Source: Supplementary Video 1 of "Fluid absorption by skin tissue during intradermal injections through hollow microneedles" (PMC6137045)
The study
The authors inject water through a single hollow metal microneedle (700 µm high, 100 µm lumen) into excised, stretched pig abdominal skin, while recording flow and imaging the tissue by optical coherence tomography (OCT).

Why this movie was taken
It is the lower frame rate, wide-field recording of one injection ("Inj1"). The needle is already in the skin, the input pressure is 100 kPa, and the needle is pulled back by 0.3 mm during the recording. It is a single greyscale vertical section through about the middle of the needle, with no dye or label. Brightness is light scattered back by tissue; water scatters none and looks dark. The needle enters from above; the skin surface (stratum corneum) is towards the top. Imaging is from below through a transparent PDMS backing that holds the lower side of the dermis fixed, so signal weakens and noise grows towards the top. Acquired at 17.2 frames/s (58 ms per frame) and shown in real time; no clock is printed. Scale bar 0.5 mm.

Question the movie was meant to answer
How do the skin tissue and its surface respond, where and how fast, when fluid is injected through a microneedle?

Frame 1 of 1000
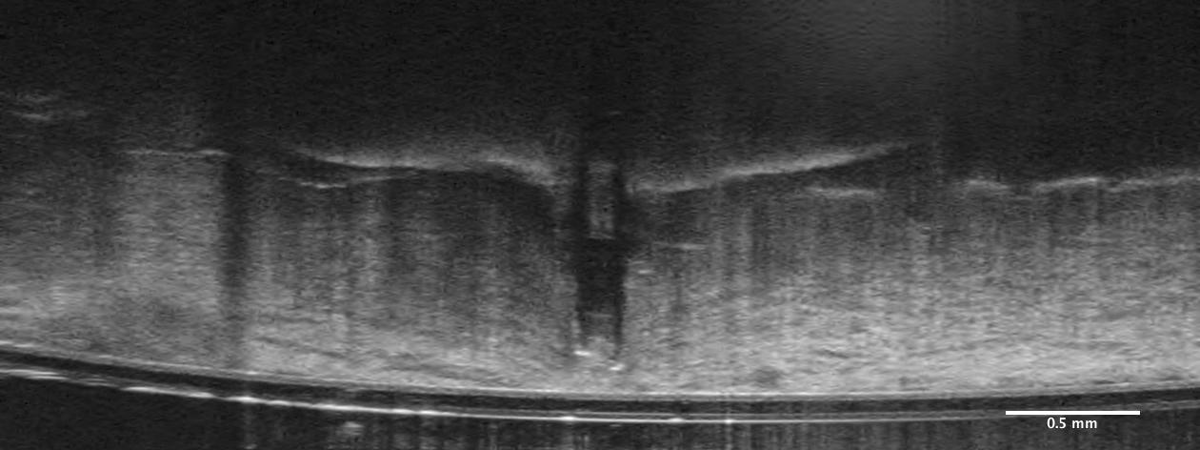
This is excised pig skin, so with no circulation or active lymph drainage to carry fluid away, injected water must be stored in the tissue or leak out. The thin epidermis, capped by water-resistant stratum corneum, covers a dermis of collagen and elastic fibres in hydrated matrix. Collagen scatters light strongly, giving the dermis its grain. In skin generally, fluid moves slowly through this dense mesh unless pressure swells it or separates its fibres. The experiment asks where water driven at 100 kPa goes, and which part of the skin yields, given that the backing holds the lower dermis.

At this moment the needle is deeply inserted: paired bright edges mark its tip only about 0.1 mm above the base of the dermis. Grey, tissue-like texture fills the lumen opening beneath a darker stretch, so a dermal plug may be blocking the outlet. The dermis below the tip is probably compressed, which would add resistance. The thick bright bands either side of the shaft are probably the needle's base pressed on the skin, because a thinner line, the stratum corneum, can be seen separately passing beneath their outer ends. The skin under the base is therefore held down. The dermis around the tip remains granular with no distinct dark pool, so I see no clear fluid accumulation yet; one frame cannot show whether water is already seeping in.

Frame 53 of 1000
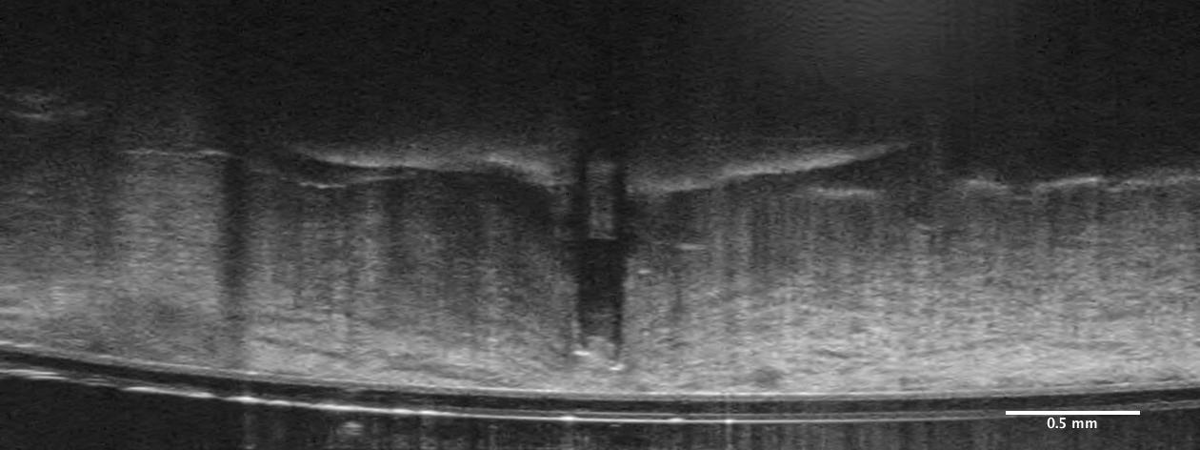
Over these 3 seconds the skin holds still. The thin surface line stays pressed beneath the needle's base, the tip stays at the same depth, and the dermal grain around it neither spreads nor darkens, so the tissue is not visibly swelling or splitting. The tissue-like material in the lumen opening also stays in place, so nothing has flushed it out.

The dermis therefore seems to be at mechanical rest around the needle, with no further visible creep or recoil after insertion. Either the driving pressure has not yet been applied, or water is entering too slowly to deform the tissue. A plugged lumen and a collagen mesh squeezed between tip and backing could both cause the latter, since compression narrows the spaces between fibres. The images alone cannot separate these; the flow record would. Slow seepage into existing matrix spaces also remains possible, because it need not move the surface measurably.

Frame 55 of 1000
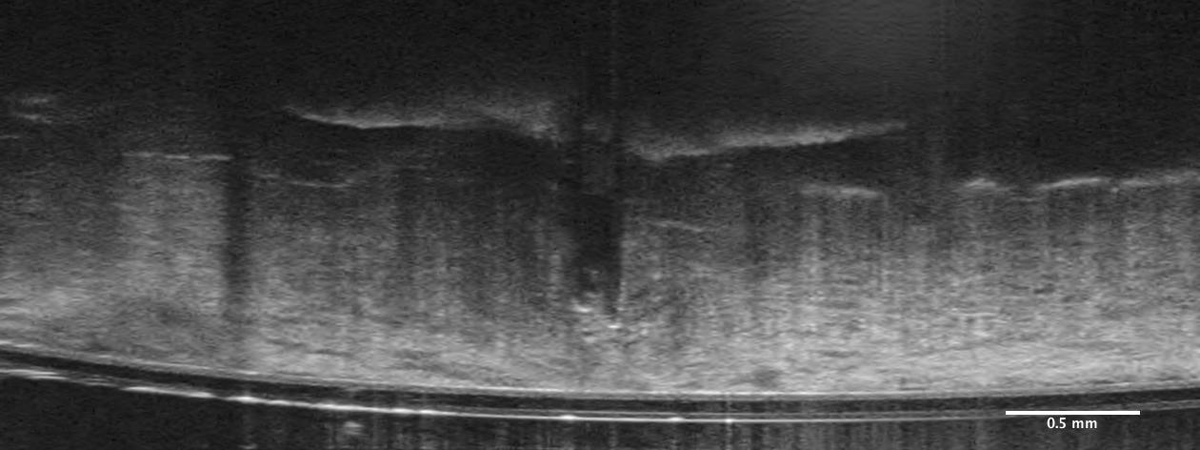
The needle is being pulled back, and the dermis beneath it is decompressing. Within about 0.12 s the tip rises roughly 0.15 mm, half the planned retraction, while the dermal base stays fixed on its backing. Granular dermis fills the space the tip leaves, with no dark pool, so the compressed collagen and elastic network probably springs back or is drawn up by the gripping shaft. A short bright reflector in the upper dermis beside the needle also rises, but only about half as far, so nearby tissue is sheared upward while the surface farther away stays put.

The needle's base, seen as long bands beside the shaft, rises almost as much as the tip and lifts away from the skin, so a darker gap opens beneath it. This frees the skin surface to move upward. The gap could be air, leaked fluid or weakly visible tissue, so it is not evidence of absorption. Relief of compression should ease flow, but grey material persists at the outlet.

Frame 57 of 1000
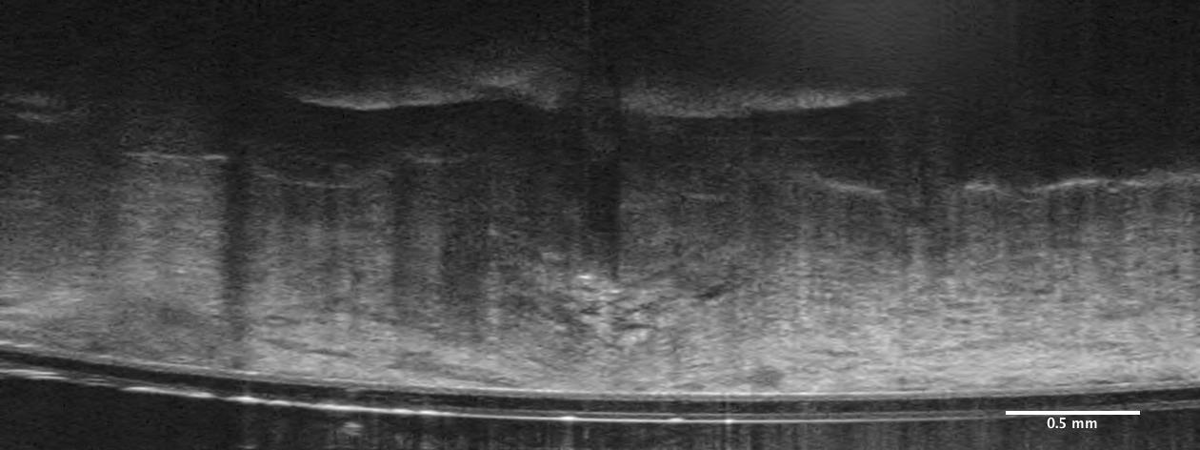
The dermis around the tip is beginning to open. As the needle rises a further 0.12–0.15 mm, bringing the total to roughly the planned 0.3 mm, small dark clefts appear in the decompressed tissue below and beside it. Most of this happens in the first half of the 0.12 s interval. The clearest cleft runs obliquely upward from beside the tip, reaching about 0.4–0.5 mm from the needle.

The clefts are probably water separating collagen bundles along weak interfaces, since relief of compression lowers the resistance to flow. Pulling by the needle could also have opened them, with water filling in behind, and a brief strain effect cannot yet be excluded. If water is emerging, any plug at the outlet no longer blocks it fully.

The reflector in the upper dermis rises about 0.1 mm, while the distant surface and fixed base stay put, so lifting is local. Because it coincides with retraction, elastic recoil explains it at least as well as swelling by fluid.

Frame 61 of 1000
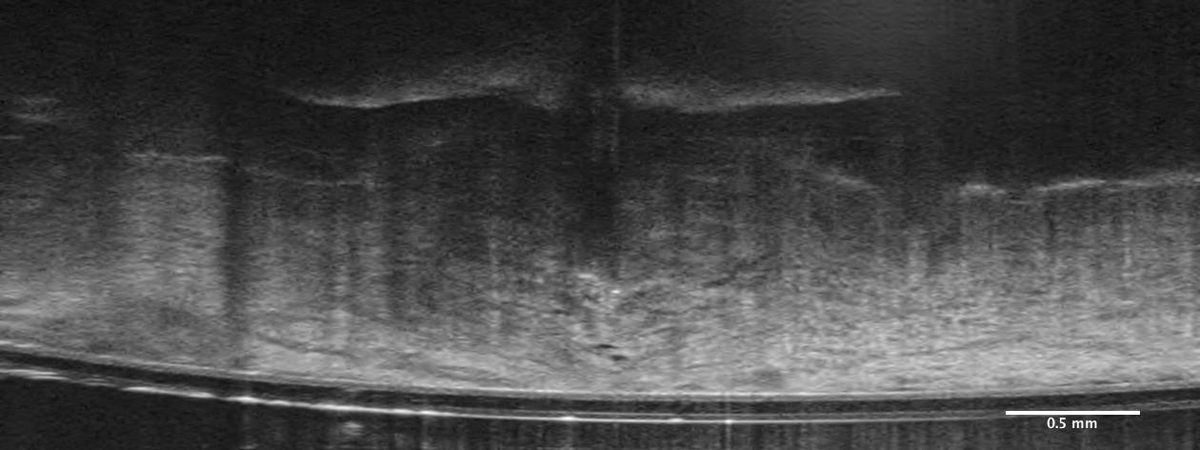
The dermis is now swelling around a needle that has stopped moving, so water is probably entering it under pressure. The tip and needle base hold their positions over these 0.23 s, yet the short reflector in the upper dermis and the nearby surface rise by roughly 0.06–0.07 mm into the gap beneath the base, mostly in the first half of the interval. The inner end of the surface band beside the needle tilts upward, while the skin farther out and the backed base stay still. With its lower side fixed, the dermis expands upward, toward its free surface.

Two slender clefts open about 0.25 mm below the tip, nearly parallel to the base, probably where water parts collagen bundles. The oblique cleft fades, perhaps as fluid redistributes or tissue shifts out of the section.

I earlier rated elastic recoil at least equal to fluid swelling; continued lifting after retraction now favours swelling, though delayed recoil may contribute.

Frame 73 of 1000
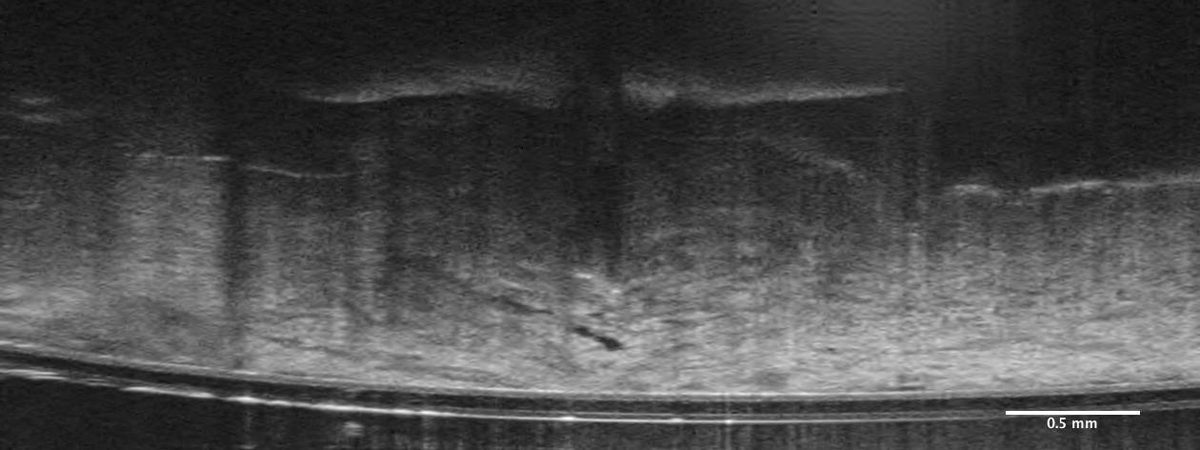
The dermis is yielding along its collagen planes while the whole layer around the needle goes on swelling, which suggests that water both collects between bundles and spreads into the mesh. The two slender clefts below the tip join within about 0.5 s into one oblique opening roughly 0.2 mm long, so they were probably parts of one split. Their combined area more than triples as they do so, then holds steady. A fainter cleft farther out and higher, almost in line with it, is clear by the end. This alignment suggests a shared weak interface between bundles; the section cannot show whether the two connect, or connect to the lumen.

The skin surface about 0.8–0.9 mm from the shaft, now a bright line sloping up toward the needle, rises another 0.06 mm over 0.7 s, more slowly than the tissue nearer the shaft rose just before, while the tip and distant skin stay nearly still. The dermal grain changes almost everywhere within about 1.3 mm of the needle, so the whole region is deforming, not only the split. These narrow clefts seem too small to account for the broad lift, so much of the water is probably dispersed in the matrix or out of section. Continued lifting with opening clefts strengthens the case for injection over recoil alone.

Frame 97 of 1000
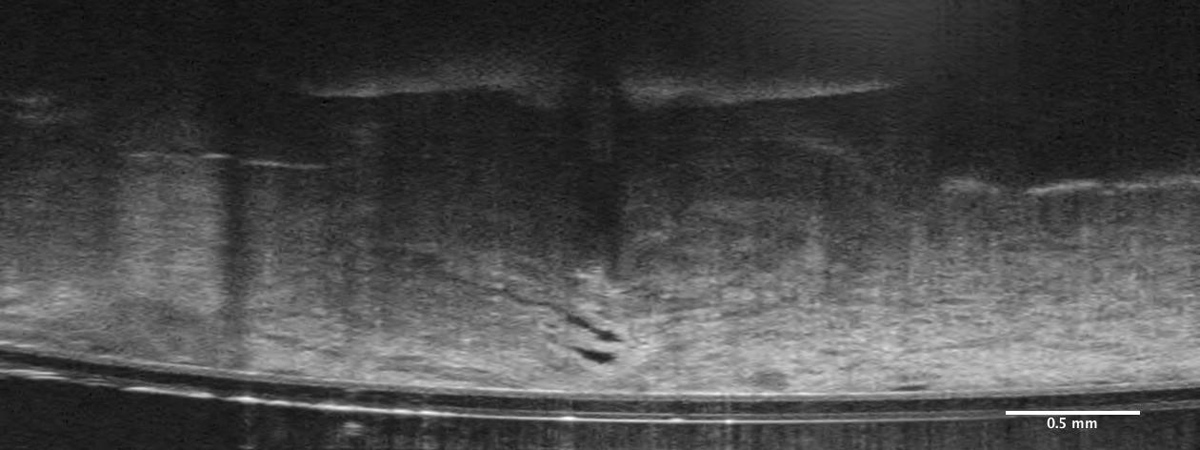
The dermis is now splitting along a second, deeper collagen plane, probably because injected water has found another weak interface as the first one lifts. A faint slit appears below the first cleft within about 0.25 s and grows steadily to the end of the interval, reaching roughly 0.14 mm long. The first cleft does not collapse: it shifts upward about 0.03 mm and lines up almost continuously with the fainter cleft farther out, supporting a shared interface between bundles. The two clefts stay separated by a thin tissue bridge, though they may connect out of section.

With the tip held still, tissue between it and the first cleft is probably squeezed as the deeper dermis expands.

Swelling continues but slows: the skin surface about 0.8–0.9 mm from the shaft rises about 0.05 mm in 1.4 s, and the surface edge outside it, about 1.3 mm out, levels with the still skin beyond. On the other side the surface still dips toward the needle, though less than before. The dent left by insertion is thus filling in, probably through swelling plus some slow elastic recovery.

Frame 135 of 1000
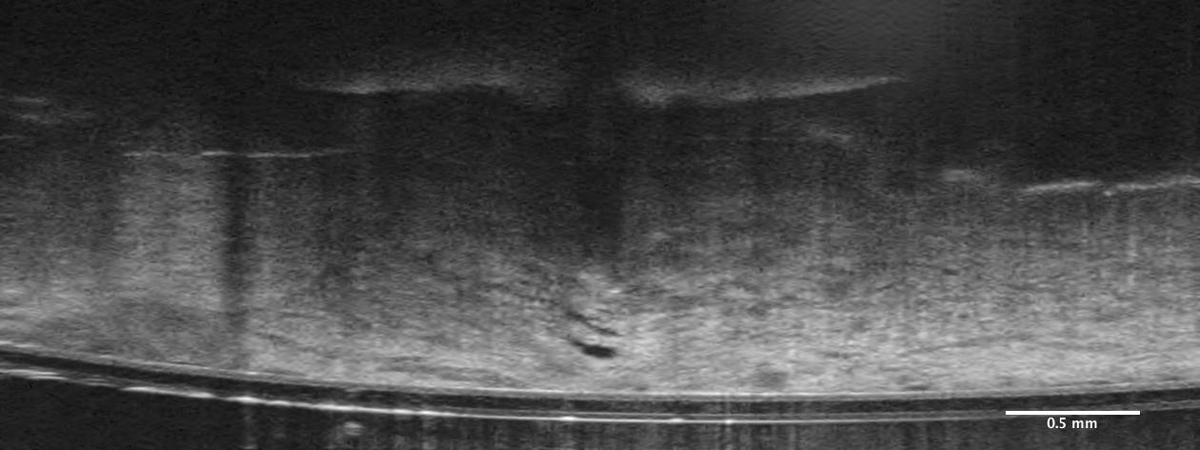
The dermis keeps swelling, and the deformation is moving away from the needle. Tissue within about 0.4 mm of the shaft now moves less than about 0.02 mm. About 1 mm out on both flanks, the upper dermis rises 0.04–0.06 mm in 2.2 s while the deeper dermis sinks by about 0.01–0.02 mm. The layer is therefore opening between them, probably where water enters, and the dermis below is pressed toward the fixed backing.

The skin surface 0.8–0.9 mm from the shaft rises gradually by about 0.05 mm. The surface edge outside it also climbs about 0.04 mm and now stands above the still skin beyond; on the other side the surface levels. A surface lifted past its neighbours is hard to explain by recoil alone.

The first cleft thins and its fainter outward extension fades, while the deeper cleft widens by about a quarter and rises about 0.02 mm. Expansion against the held needle is probably pressing the upper interface shut and spreading its water; movement out of section could look similar. The needle base's apparent slight rise may be optical, as swollen tissue lengthens the light path.

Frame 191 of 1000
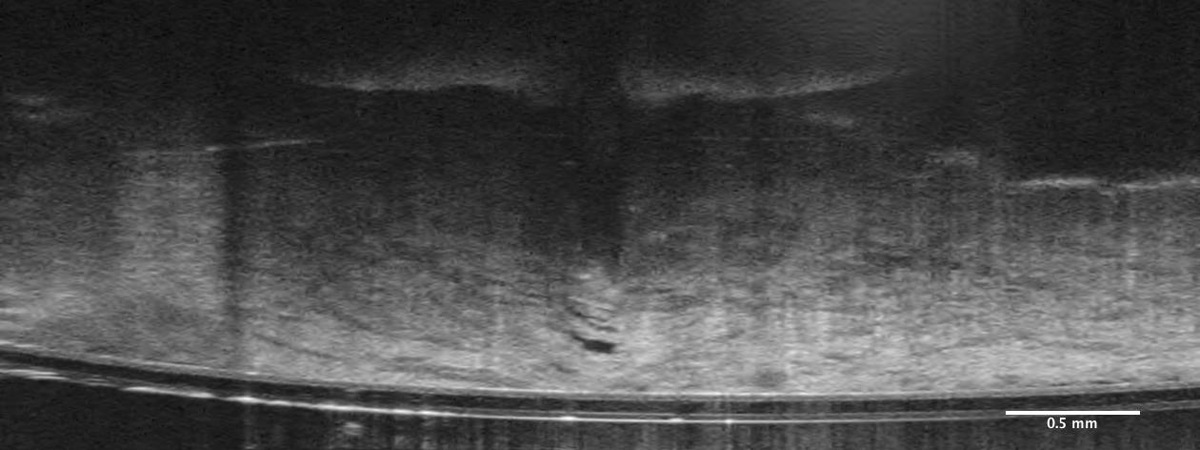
The swollen region is still expanding upward, and the lift is now as strong farther out as near the needle. Over 3.2 s the raised surface edge about 1.3 mm from the shaft climbs by roughly 0.07 mm, while the surface 0.8–0.9 mm out rises about 0.06 mm. The skin just beyond lifts barely 0.02 mm. On the other side, the surface now tilts up toward the needle, beyond levelling, which fits a growing mound better than recoil of the insertion dent.

Meanwhile a diffuse, patchy darkening appears in the mid-dermis about 1.1 mm from the needle within 0.5 s, strengthens by about 1 s and persists. It lies close to where the dermis is parting: tissue above it rises about 0.06 mm, while tissue beneath sinks about 0.015 mm. Water is probably spreading there among many collagen bundles, lowering scattering without opening one clean split, although bundles reorienting or moving out of section could look similar. The sinking suggests that the swollen layer is squeezing the dermis below it.

The deeper cleft stays open without growing and rises slightly. The upper one fades further but remains a thin slit, so it has not fully sealed. These splits may still carry water, but most storage is probably elsewhere.

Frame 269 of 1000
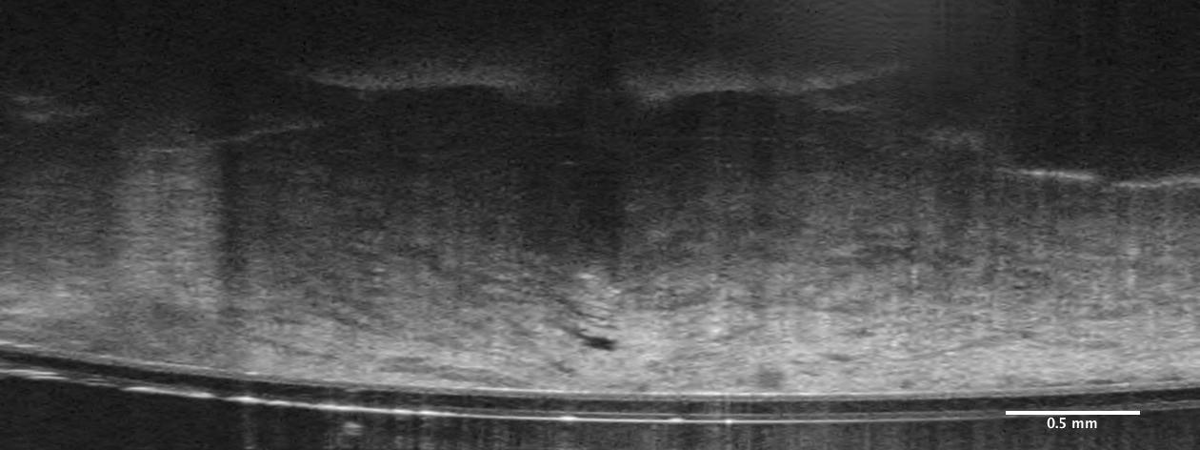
The swelling is spreading sideways through the dermis, so the lift is now greater away from the needle than beside it. Over these 4.5 s the raised surface edge about 1.3 mm from the shaft climbs another 0.06–0.07 mm, somewhat slower than before, while the surface closer in, 0.8–0.9 mm out, rises only about 0.04–0.05 mm. The skin just beyond starts to join the mound: its inner end rises roughly 0.04 mm, but it hardly moves some 0.4 mm farther out, so this segment tilts as though hinged. On the other side, the surface steepens toward the needle by about 0.06 mm.

Inside the flank the parting level has moved outward. About 1.4 mm from the shaft the middle and upper dermis now rise by 0.04–0.07 mm while the deep dermis sinks about 0.007 mm. Injected water is probably advancing radially between collagen bundles along this sloping zone, lifting the tissue above and pressing down what lies below. The inner surface's slowing could reflect nearby matrix filling or resistance from the approaching needle base.

The upper cleft nearly disappears and the deeper one keeps about the same size while the mound grows, further evidence that most storage lies outside these visible splits. The upper one may have drained, been squeezed shut or shifted out of section.

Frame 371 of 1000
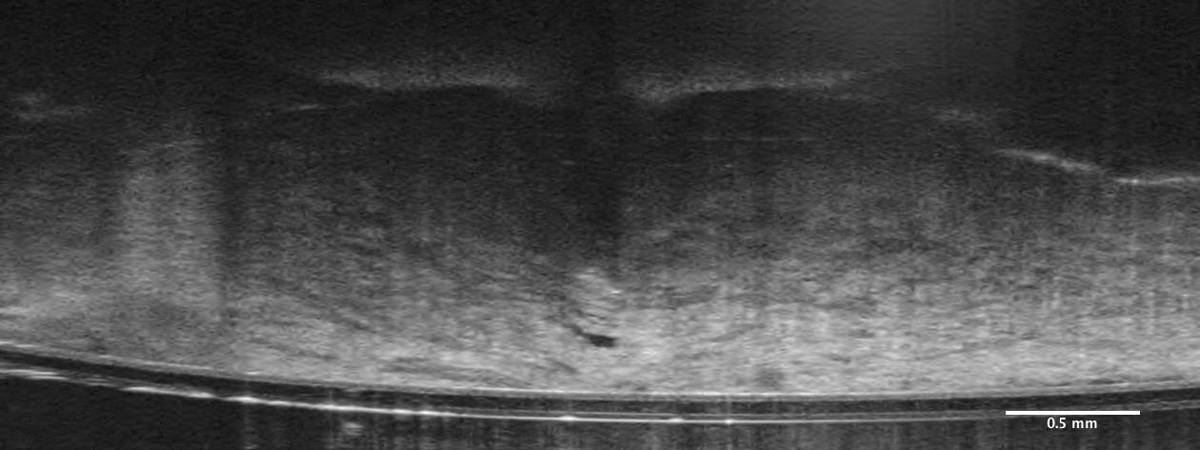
The dermis keeps absorbing water, and its swelling is still extending outward. Over 5.9 s the raised surface edge about 1.3 mm from the shaft climbs another 0.08 mm or so, at a slightly slower rate, while the segment just beyond responds more than before: its inner end rises about 0.07 mm and its outer end, about 1.8 mm from the shaft, nearly 0.04 mm. The farthest skin hardly moves. On the opposite flank the surface rises 0.06–0.07 mm. If the mound is roughly circular, this slower inner but wider outer lift implies that total inflow has not fallen much, so the tissue as a whole shows no sign of being full.

The dermis within about 0.4 mm of the shaft moves less than 0.01 mm, so expansion there has largely stopped. About 1.4 mm out the upper and middle layers rise about 0.04 mm while the deep layer sinks 0.01–0.015 mm, still being squeezed as the layer above opens.

The surface 0.9 mm from the shaft has closed to within about 0.04 mm of the needle base, which may soon restrain it. The deeper cleft stays open but does not enlarge. Water is therefore probably spreading through many small spaces between collagen bundles; the mid-dermal darkening persists, though weak signal makes its outline uncertain.

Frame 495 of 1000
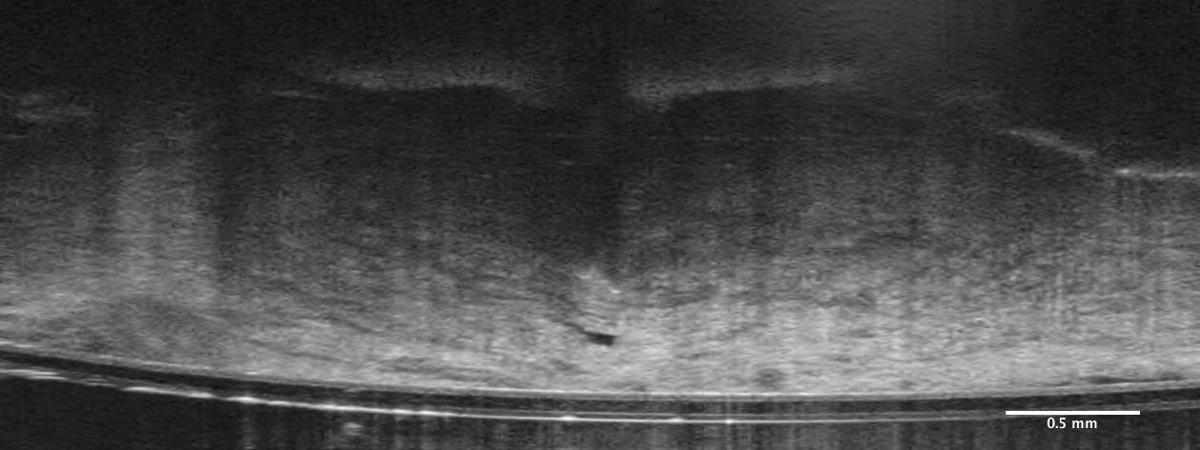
The dermis is still taking up water, its swelling front has reached the skin almost 2 mm from the shaft, and a new opening appears beneath it. Over 7.2 s the farthest segment, almost still before, lifts about 0.03 mm at its inner end and about 0.02 mm farther out. The neighbouring segment rises steadily by roughly 0.07–0.08 mm at its inner end and less at its outer end.

Just above the backing, about 1.9–2.2 mm out, a slim dark gap opens in the second half of the interval and reaches about 0.02 mm in thickness. About 2.1 mm out the deepest dermis rises around 0.014 mm, most of the lift of the surface above it, so this outer skin is partly being raised from below rather than swelling through its depth. Water may have reached the backing, or the growing mound may be peeling the dermis off it.

The raised edge nearer the shaft climbs about 0.07 mm, slower than before. The surface 0.9 mm out now meets the needle base, and the opposite surface flattens just below it. The base may be starting to restrain the mound, which would favour sideways storage, but inner dermis nearing its swelling limit could do the same.

Upper dermis beneath the rising flank darkens diffusely, without a pool, consistent with water dispersed between collagen bundles, though added depth also weakens signal there. The deep cleft thins slightly, so it is not the growing store.

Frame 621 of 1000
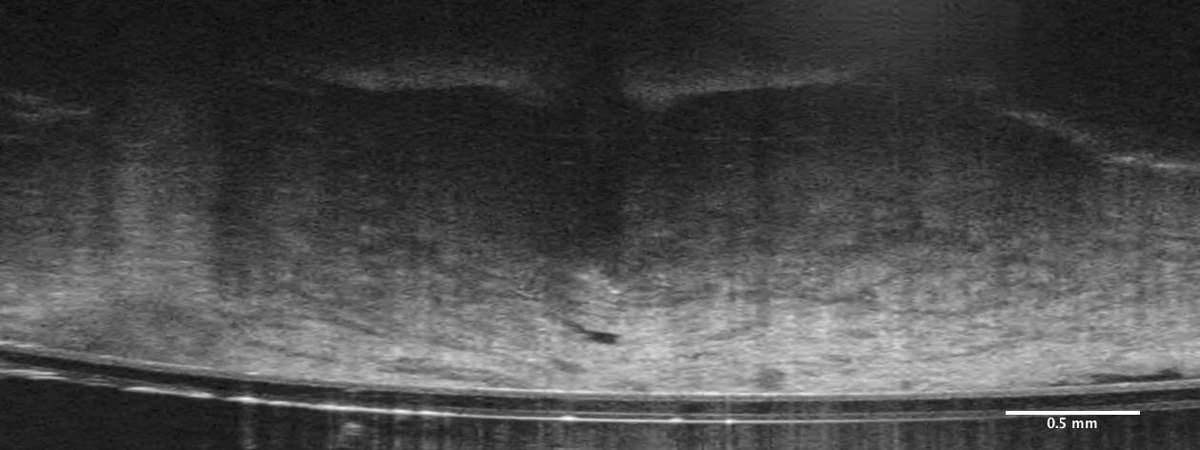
The outer dermis on this flank is now lifting faster, partly because it is parting from its backing. The slim gap just above the backing, about 2 mm out, enlarges about 2.5-fold in section over 7.3 s and doubles in thickness to about 0.04 mm. About 2.1 mm out, the deepest dermis rises almost 0.02 mm, roughly half the lift of the surface above. Nearer the shaft, at about 1.9 mm, this lift-off makes up only about a quarter to a third. The rest comes from thickening within the dermis. The gap could hold injected water under pressure or simply follow the mound's upward pull; the section cannot tell.

The segment about 2 mm from the shaft rises steadily, by roughly 0.05 mm at its inner end and 0.03 mm farther out, so it tilts as a whole instead of hinging near its inner end. The neighbouring segment's inner end climbs about 0.07 mm, slightly slower than before. On the opposite flank, the surface 1.3 mm out rises about 0.05–0.06 mm and that at 1.8 mm starts to lift, by about 0.02 mm, but skin some 2 mm out hardly moves, so spread is uneven.

The upper dermis beneath the outer flank darkens diffusely, consistent with water dispersing between collagen bundles, though weaker signal through the thicker tissue could contribute. The deep cleft keeps its size and stores no more.

